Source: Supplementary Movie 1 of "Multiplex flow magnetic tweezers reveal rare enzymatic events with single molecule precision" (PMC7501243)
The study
The authors build an instrument that combines magnetic tweezers with sideways flow to pull and twist many single DNA molecules at once, and use it to study the bacterial enzyme gyrase. DNA length is read from the lateral position of a bead.

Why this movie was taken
It shows the flow reversal step used to check tethers before an experiment. This is a purified system with no cells. Bright spots are 1 µm superparamagnetic beads, lit laterally in dark field; the DNA is not visible. The DNA constructs are about 21 kb (contour length 6.8 µm), held to the glass by biotin-streptavidin and to the bead by digoxigenin-antibody. Flow is switched between positive and negative 20 µl/min. The main view is a 5.2 × 3 mm field with about 30,000 beads; yellow-framed insets are 10x (upper) and 100x (lower) zooms. Scale bars 500, 50 and 5 µm; pixels about 1.56 µm wide after 2× binning. Frame interval and the times of reversal are not stated.

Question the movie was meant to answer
How do the beads respond, if at all, when the flow direction is reversed, and do they all respond alike?

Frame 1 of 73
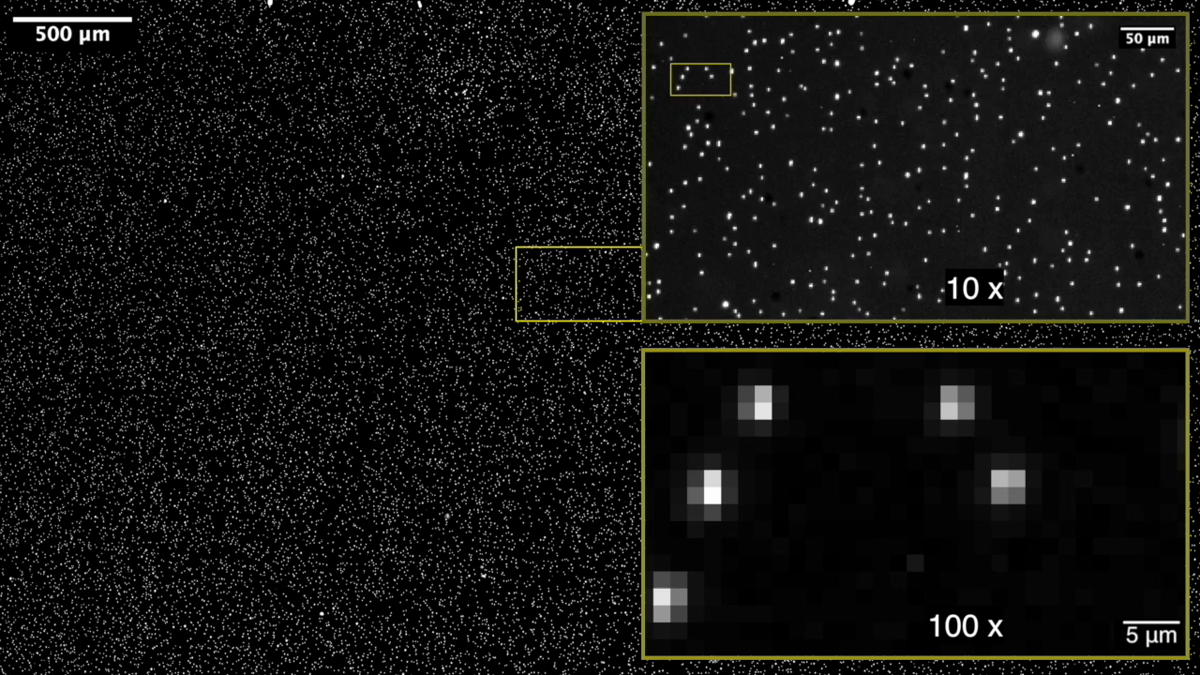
Each bead here reports on a DNA molecule too thin to see. A roughly 21 kb duplex is anchored to the glass through biotin-streptavidin and to a 1 µm bead through digoxigenin and its antibody. DNA this long behaves as an entropic spring: left alone it coils up, but drag on the bead pulls it out downstream toward its 6.8 µm contour length, and the bead stops where tension balances drag. Reversing the flow should therefore swing a tethered bead about its anchor to the other side, a shift of up to nearly twice the contour length, or somewhat over 13 µm. A bead stuck to the glass should stay put, a free bead should wash away, and a bead held by several DNAs should probably travel less. The reversal thus tests each attachment before gyrase is studied.

At this moment the beads are densely but mostly singly dispersed across the surface, including five distinct ones in the highest zoom; a few larger, brighter spots are probably clumps. Many neighbours lie farther apart than one DNA length, so most molecules should act independently. One frame cannot show which beads are tethered, or which way flow is stretching them, if it is on; these positions are the reference for what follows.

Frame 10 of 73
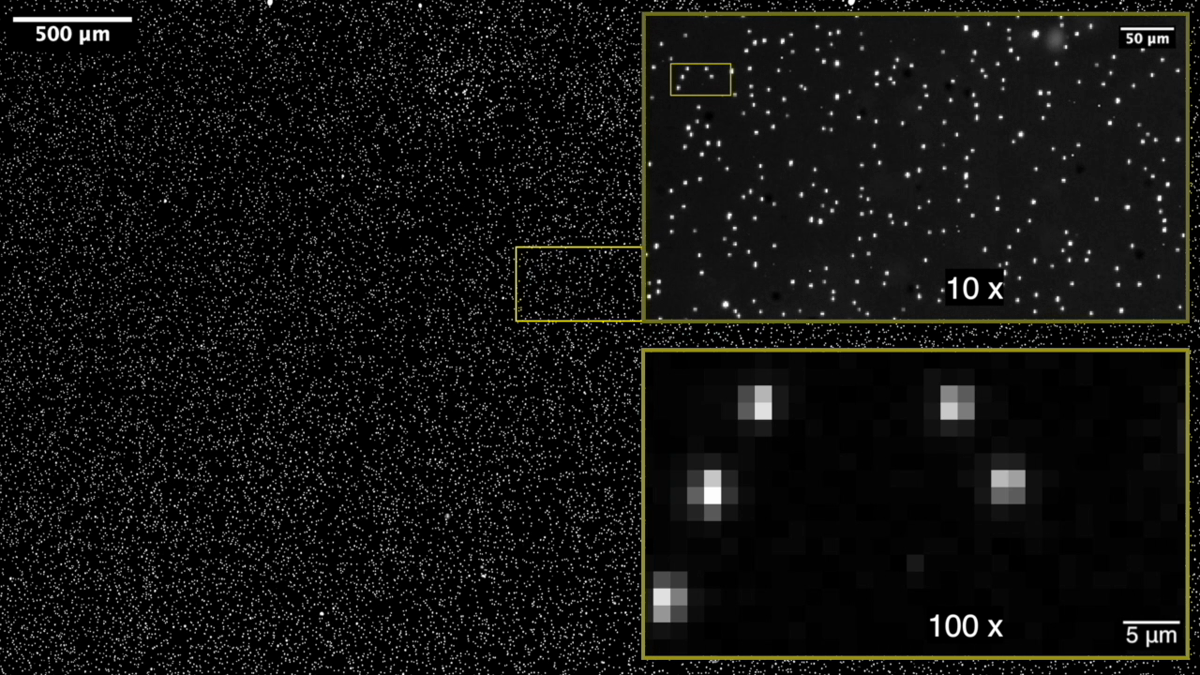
The tethers are holding their beads at steady positions, and no reversal response has begun. All five beads in the highest zoom stay within the same pixels (about 1.56 µm), and the wider pattern keeps its arrangement, with no obvious detachment or stream of free beads. The slight changes in how a bead's light is shared between neighbouring pixels, most noticeable in the one farthest to the right, are at the level of frame-to-frame flicker. They could be small thermal motion or camera noise.

This stillness fits DNA already extended by constant flow, where drag and entropic tension balance, but beads stuck to the glass would look the same. Even a slack tether would probably let its bead wander only about half a micrometre along each axis, so steadiness at this resolution does not prove that flow is on. Only a change in drag direction can separate these cases.

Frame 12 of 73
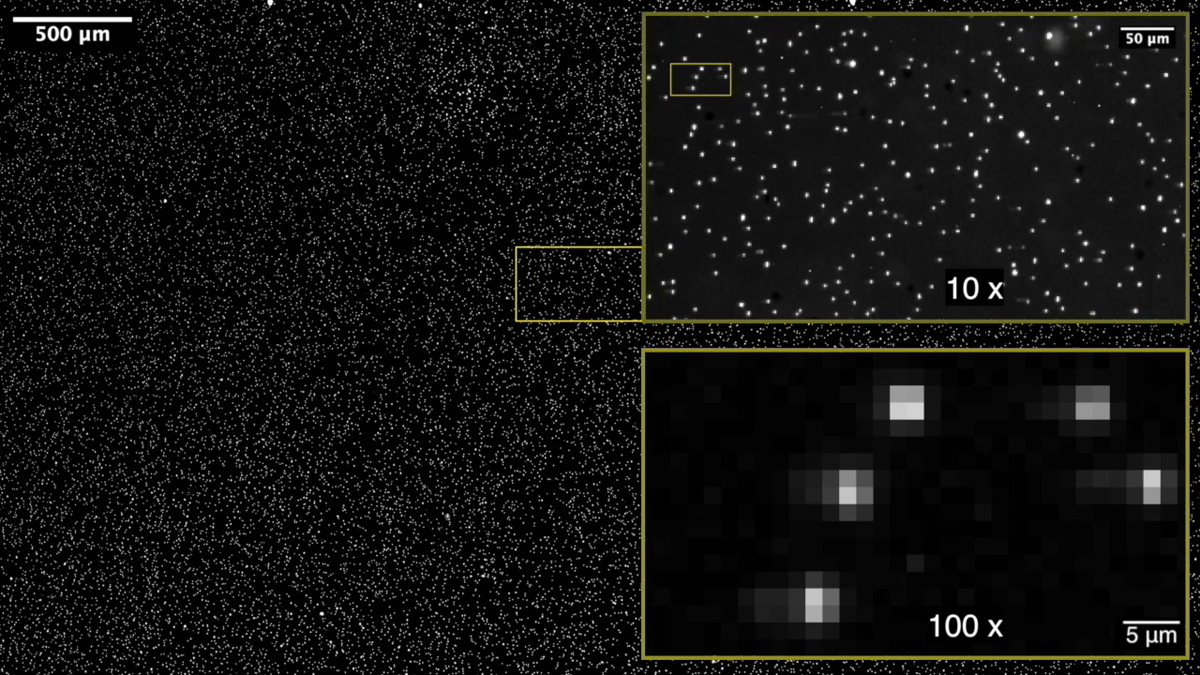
The flow has reversed, and drag now swings the tethered beads over their anchors to re-extend the DNA on the opposite side. All five beads in the highest zoom move right by about 12.4 to 13.6 µm with little sideways shift, while a faint spot among them, probably debris, stays put. This nearly matches twice the 6.8 µm contour length, so each molecule was probably already stretched leftward close to full length. That settles the earlier ambiguity: a slack tether would have given only about half this shift. The anchors should lie near the midpoints, although pixel size and bead radius blur the exact extension.

The swing takes only about two frames. Light first smears downstream, then trails upstream as beads arrive. The upper-left bead finishes without a tail while others still trail, so the timing varies slightly.

The beads do not all respond alike. In the wider zoom roughly 60% shift by about 13 µm, as single full-length tethers should. About a quarter stay where they were, so they are probably adsorbed to the glass or held by several DNAs. Roughly a tenth stop short, after 2–11 µm, which fits multiple or shorter DNAs. One bead is still a long streak in mid-flight, which suggests a longer tether.

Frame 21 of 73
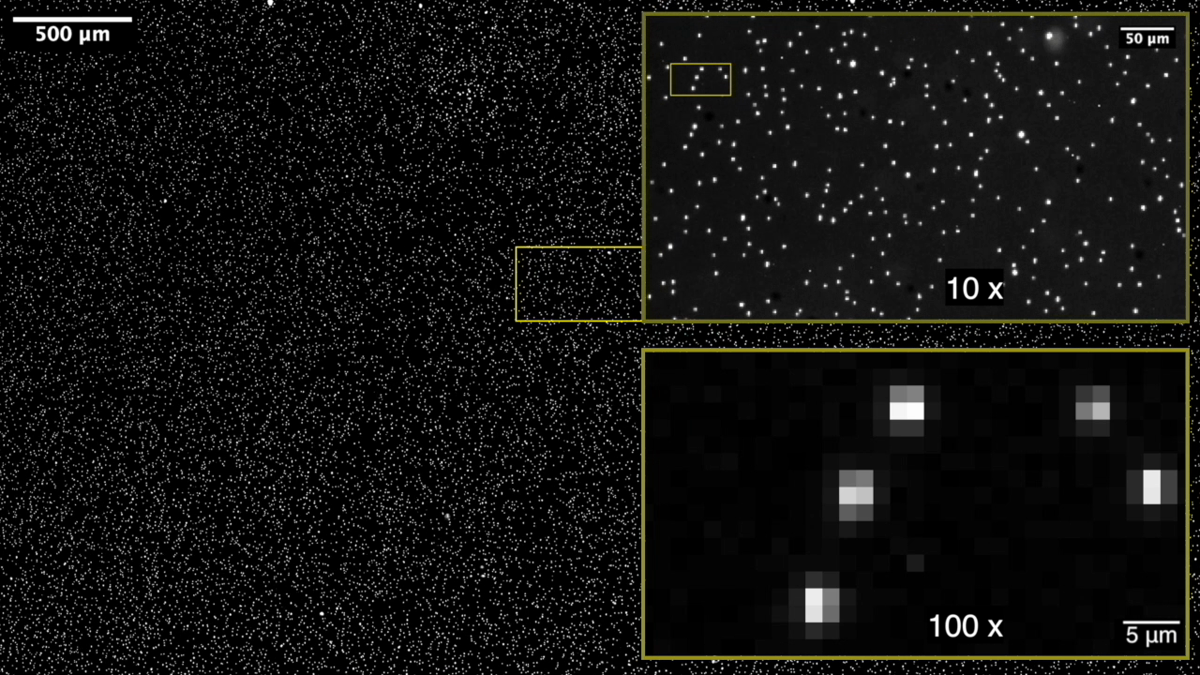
The tethers have finished their swing and now hold the beads on the new downstream side, where DNA tension again balances drag. The upstream tails vanish by frame 13 and each bead's light gathers into a compact spot, so the tails were probably the last part of the transit caught within one exposure. The middle-left and upper-right beads each gain about another half micrometre as they settle. After that, all five keep the same pixels through frame 21, with only flicker. The abrupt stop fits the known mechanics of DNA, whose resistance rises steeply near full contour length.

Not every bead went on time. In the wider zoom at least four that had stayed at their starting side spring loose between frames 13 and 17 and swing downstream within about a frame, three of them by the usual 13.2–13.6 µm. Each therefore had a working tether and was probably held back by a weak contact between bead and glass, which steady drag broke. The streaking bead arrives by frame 13 about 39 µm from its start, and a second bead makes a swing of about 41 µm. That is close to three times the usual swing, so these two probably hang from several constructs joined end to end.

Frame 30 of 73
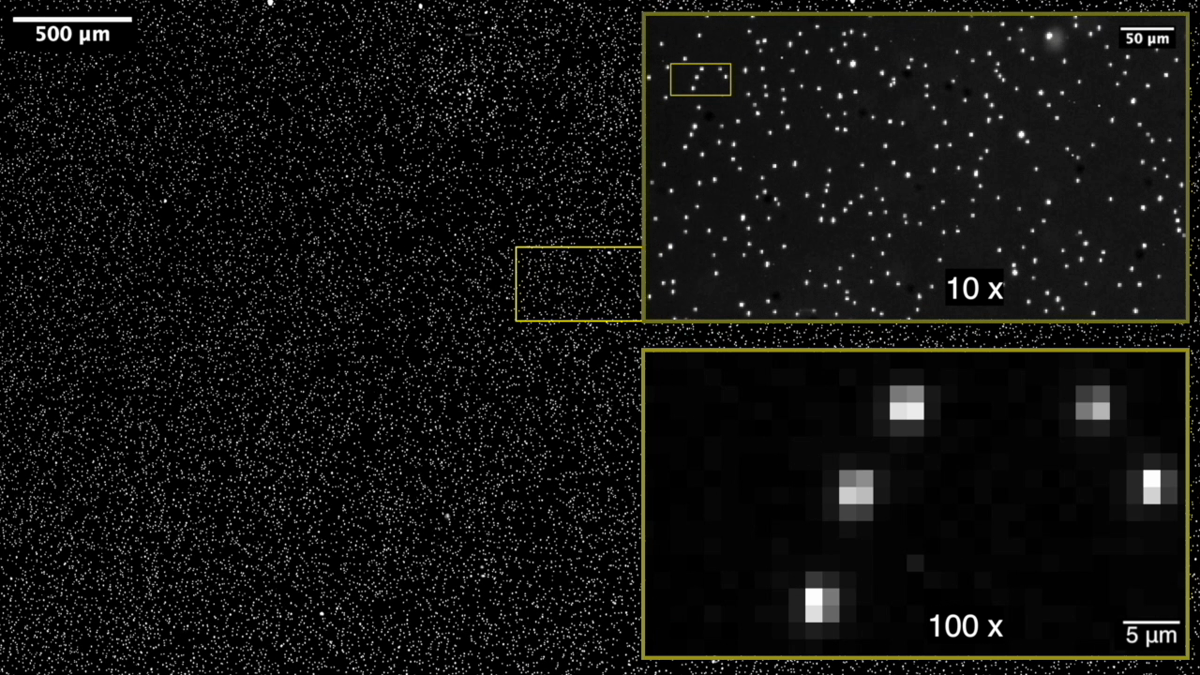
Most DNA tethers are still stretched to the new downstream side, and none of the five beads in the highest zoom leaves its pixels. Their changes in brightness are only flicker.

Here position says more than stillness. If flow had stopped, entropic recoil would have drawn each bead well over a micrometre back toward its anchor, so the held displacement means drag is still acting. Thermal motion of DNA this taut should be roughly 0.1 µm or less, well below one pixel, which explains why the beads look fixed.

Drag is meanwhile still freeing beads that lagged. In the wider zoom one swings about 11.5 µm in two steps at frames 25–26, another moves about 7.5 µm at frame 29, and a third leaves its starting place at frame 30. That last one makes the faint smear along the flow axis near the lower edge: a bead now sits at its downstream end, about 13 µm from where one has just vanished. The smear is thus a tethered bead caught in mid-swing. Releases scattered long after the reversal fit the chance breaking of weak bead–glass contacts under constant pull, while the biotin-streptavidin and digoxigenin-antibody links hold.

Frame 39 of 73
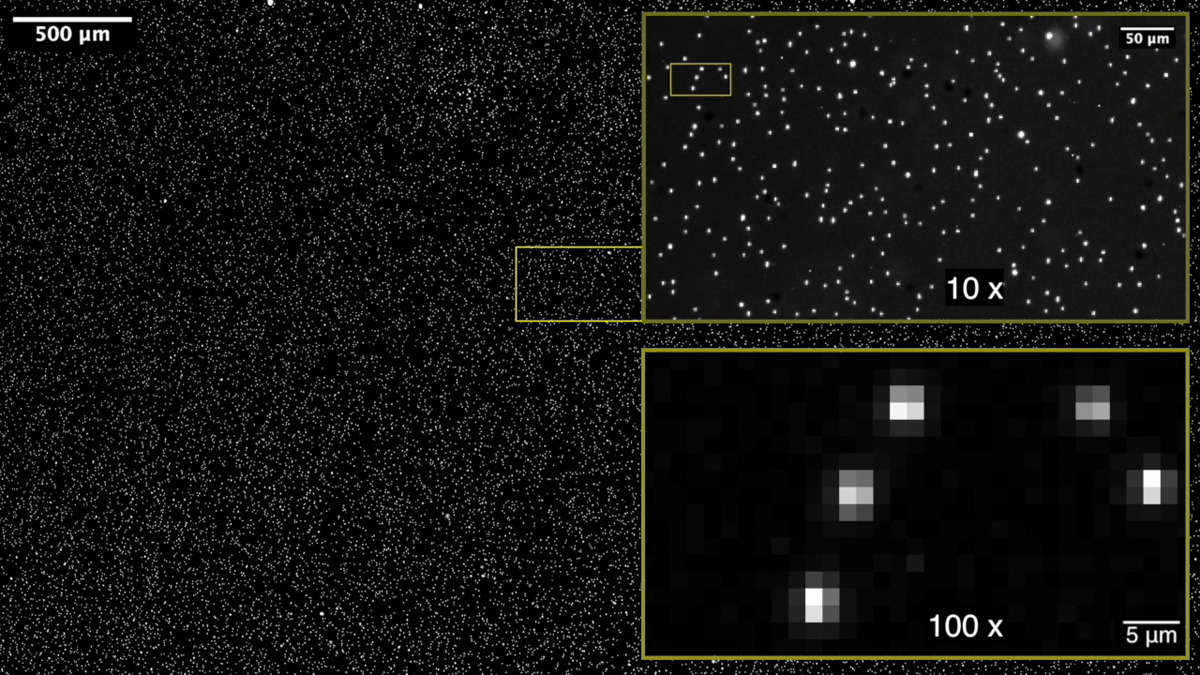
Flow drag and DNA tension remain balanced, and all five beads in the highest zoom keep the same pixels through frame 39. Their shifts in brightness are no larger than the flicker between neighbouring frames, so there is no sign of recoil, slippage or rupture in these tethers.

The bead that made the streak near the lower edge of the wider zoom at frame 30 is compact from frame 31 and stays at its new place about 13 µm downstream. It stops where a single full-length tether should stop it, so its DNA was intact all along and only the bead had been held back.

At frame 34 another bead that had ignored the reversal lets go and swings about 12.9 µm in the same direction, then holds. Two such releases in the same direction, each ending near twice the contour length, also show that flow is still on and still points the same way. The still beads are therefore a mixture: some can be freed by drag, and others have so far resisted it.

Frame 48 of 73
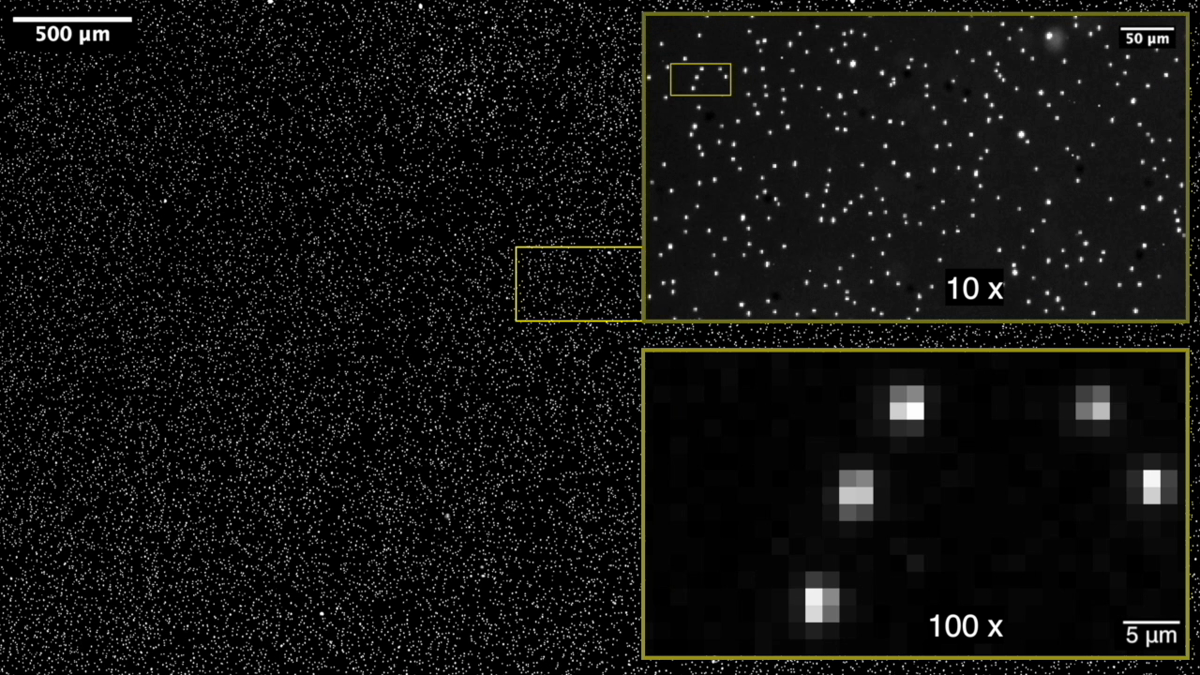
The DNA of the five beads in the highest zoom stays stretched downstream, with tension balancing drag, and all five keep the same pixels through frame 48. The upper-left and upper-right beads put slightly more of their light into their downstream pixels after frame 39. This lean is only about 0.1 µm, though, and varies from frame to frame, so it cannot be read as further DNA stretching. Near full contour length, even a modest change in drag would probably alter extension by too little to resolve here.

None of these beads recoils toward its anchor or vanishes, so flow is sustained and their end attachments tolerate the load. In the wider zoom one more late bead breaks free at frame 47 and swings about 13.6 µm downstream, a full single-tether swing. It had sat through more than thirty frames of steady drag first, so the contact that held it was probably near the limit of what this force can break. Immobility soon after a reversal therefore does not prove that a bead lacks a usable tether.

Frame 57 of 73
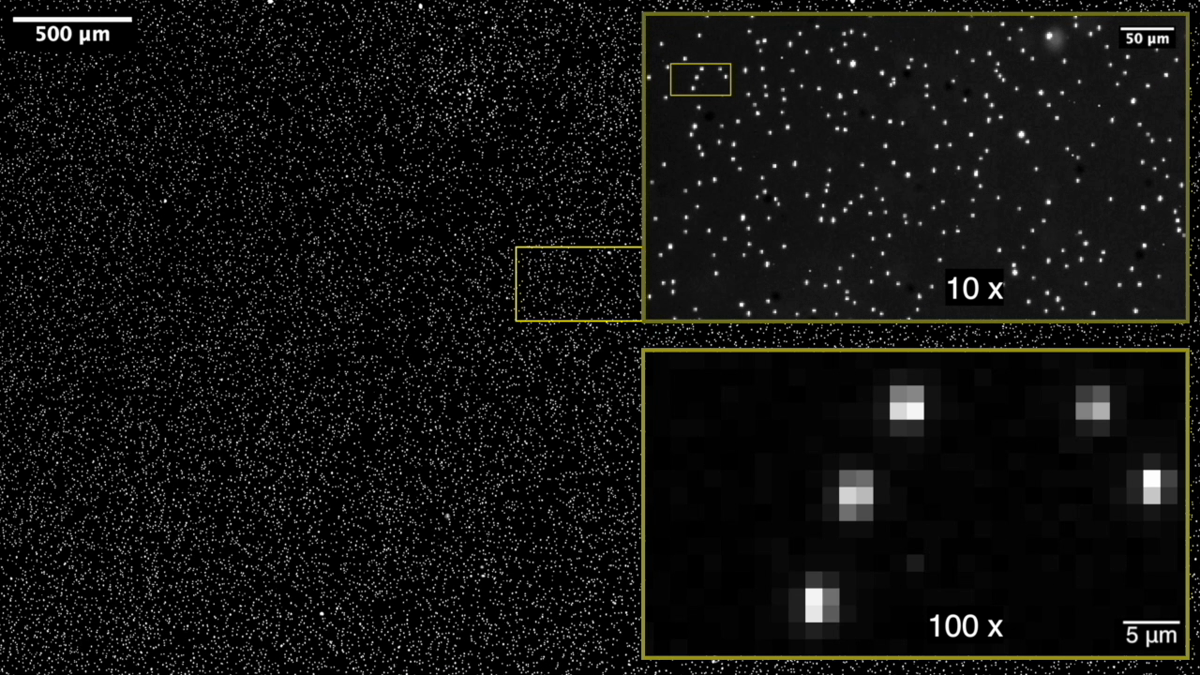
The tethers hold their stretched state and no second reversal has begun. All five beads in the highest zoom stay in the same pixels through frame 57, with no recoil toward an anchor and no obvious bead loss in the wider zoom.

The slight downstream lean noted at frame 48 does not persist. By frame 57, the two upper beads share their light more evenly between neighbouring pixels, and the two left-hand beads lean slightly upstream. This supports reading the lean as a fluctuation rather than progressive DNA stretching or slipping attachments. The DNA is probably still near full extension, where its stiffness keeps bead position insensitive to small changes in flow.

One more bead in the wider zoom springs loose at frame 49 and swings about 13.5 µm downstream; no other does so before frame 57. About a quarter of the beads there still sit where they began. These have now withstood the whole hold, so firmer adsorption or several DNAs is more likely for them than a delayed release, though a delay cannot be excluded for any one bead.

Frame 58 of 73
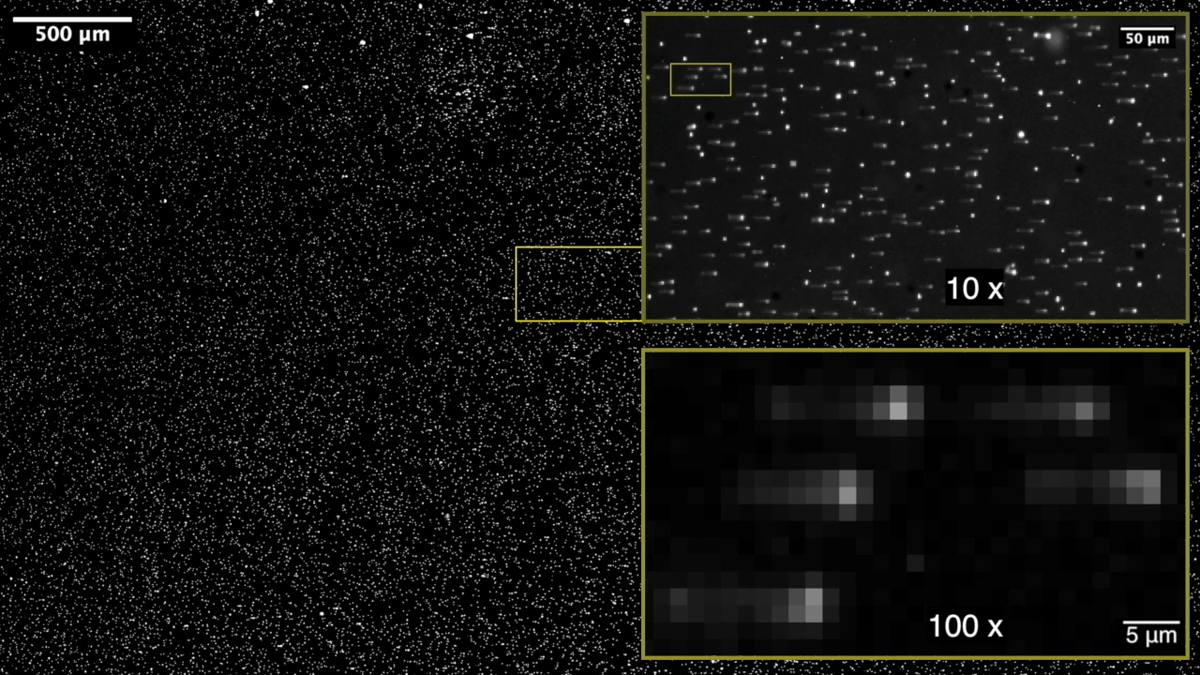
The second reversal has begun: drag has switched sign, and the DNA tethers are letting their beads swing back over the anchors. All five beads in the highest zoom keep their brightest light within about a pixel of the old position, with faint tails reaching roughly 10–13 µm toward their starting side. One exposure has probably caught both a wait near the old endpoint and a rapid crossing. The slight backward shift of the bright heads fits DNA relaxing little while drag first falls, then recoiling as it nears zero. The lower-left bead's tail brightens at its far end, suggesting it has just reached the opposite limit.

The beads again do not all respond alike. In the wider zoom most streak in parallel, as single full-length tethers should, and beads that broke free late in the hold now streak with them, so their tethers work in both directions. A clear minority remain compact and in place. Most of these also ignored the first reversal, which favours adsorption to the glass or several DNAs. A few, however, had swung the first time and now sit still on the far side; they may have stuck there, or may simply be starting late.

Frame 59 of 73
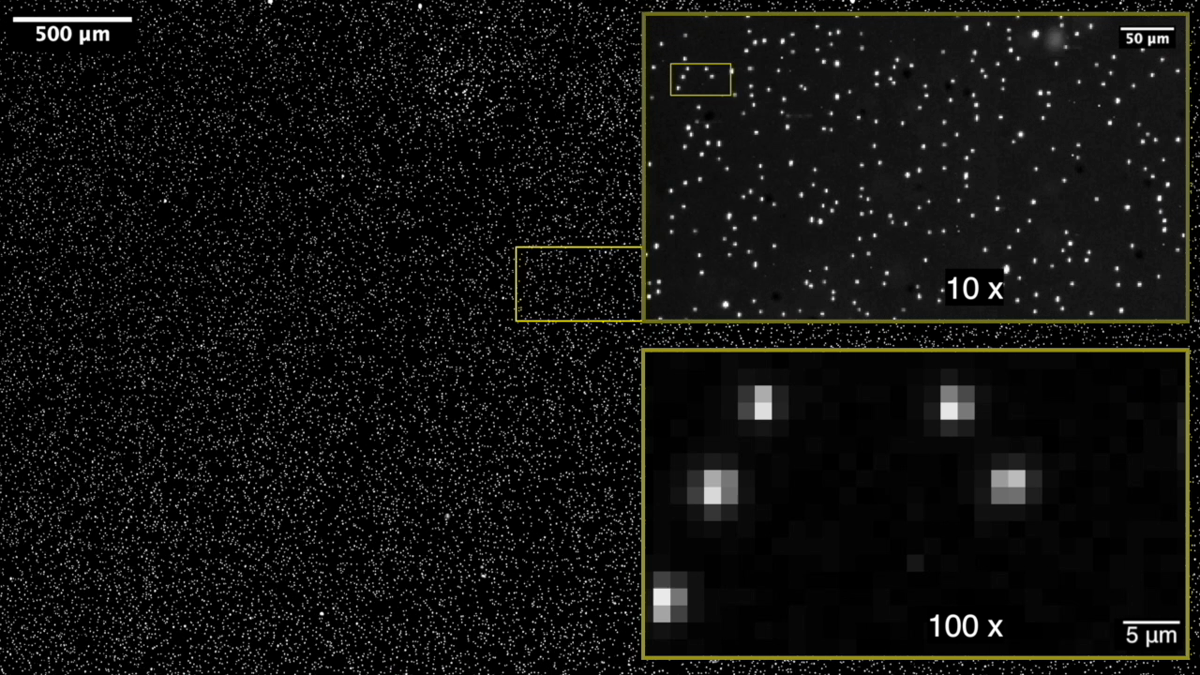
The DNA tethers have completed the return swing, or nearly so, and are taut again on their starting side, where tension once more balances the reversed drag. All five beads in the highest zoom are compact again, about 13–14 µm from where they were held before this reversal. This matches the first swing in the opposite direction, so both end attachments survived and there is no sign of slippage beyond pixel resolution. The beads also end about 1–2 µm beyond the visible tails, so the lower-left bead had not quite reached its limit at frame 58. DNA probably gained this last extension as drag built up.

In the wider zoom about a quarter of the beads keep their places through both reversals, probably through firm adsorption or several DNAs. The short-swinging beads return by the same short distance, so their limit is a repeatable property of the tether. At least five beads that had swung before are still on the far side. They were mobile then, so they have probably stuck there, though some may only be late. One of the two long-tether beads is still a streak on its way home. The brightest mobile spots, probably clumps, swing about 13–15 µm, so mobility alone does not prove a single bead.

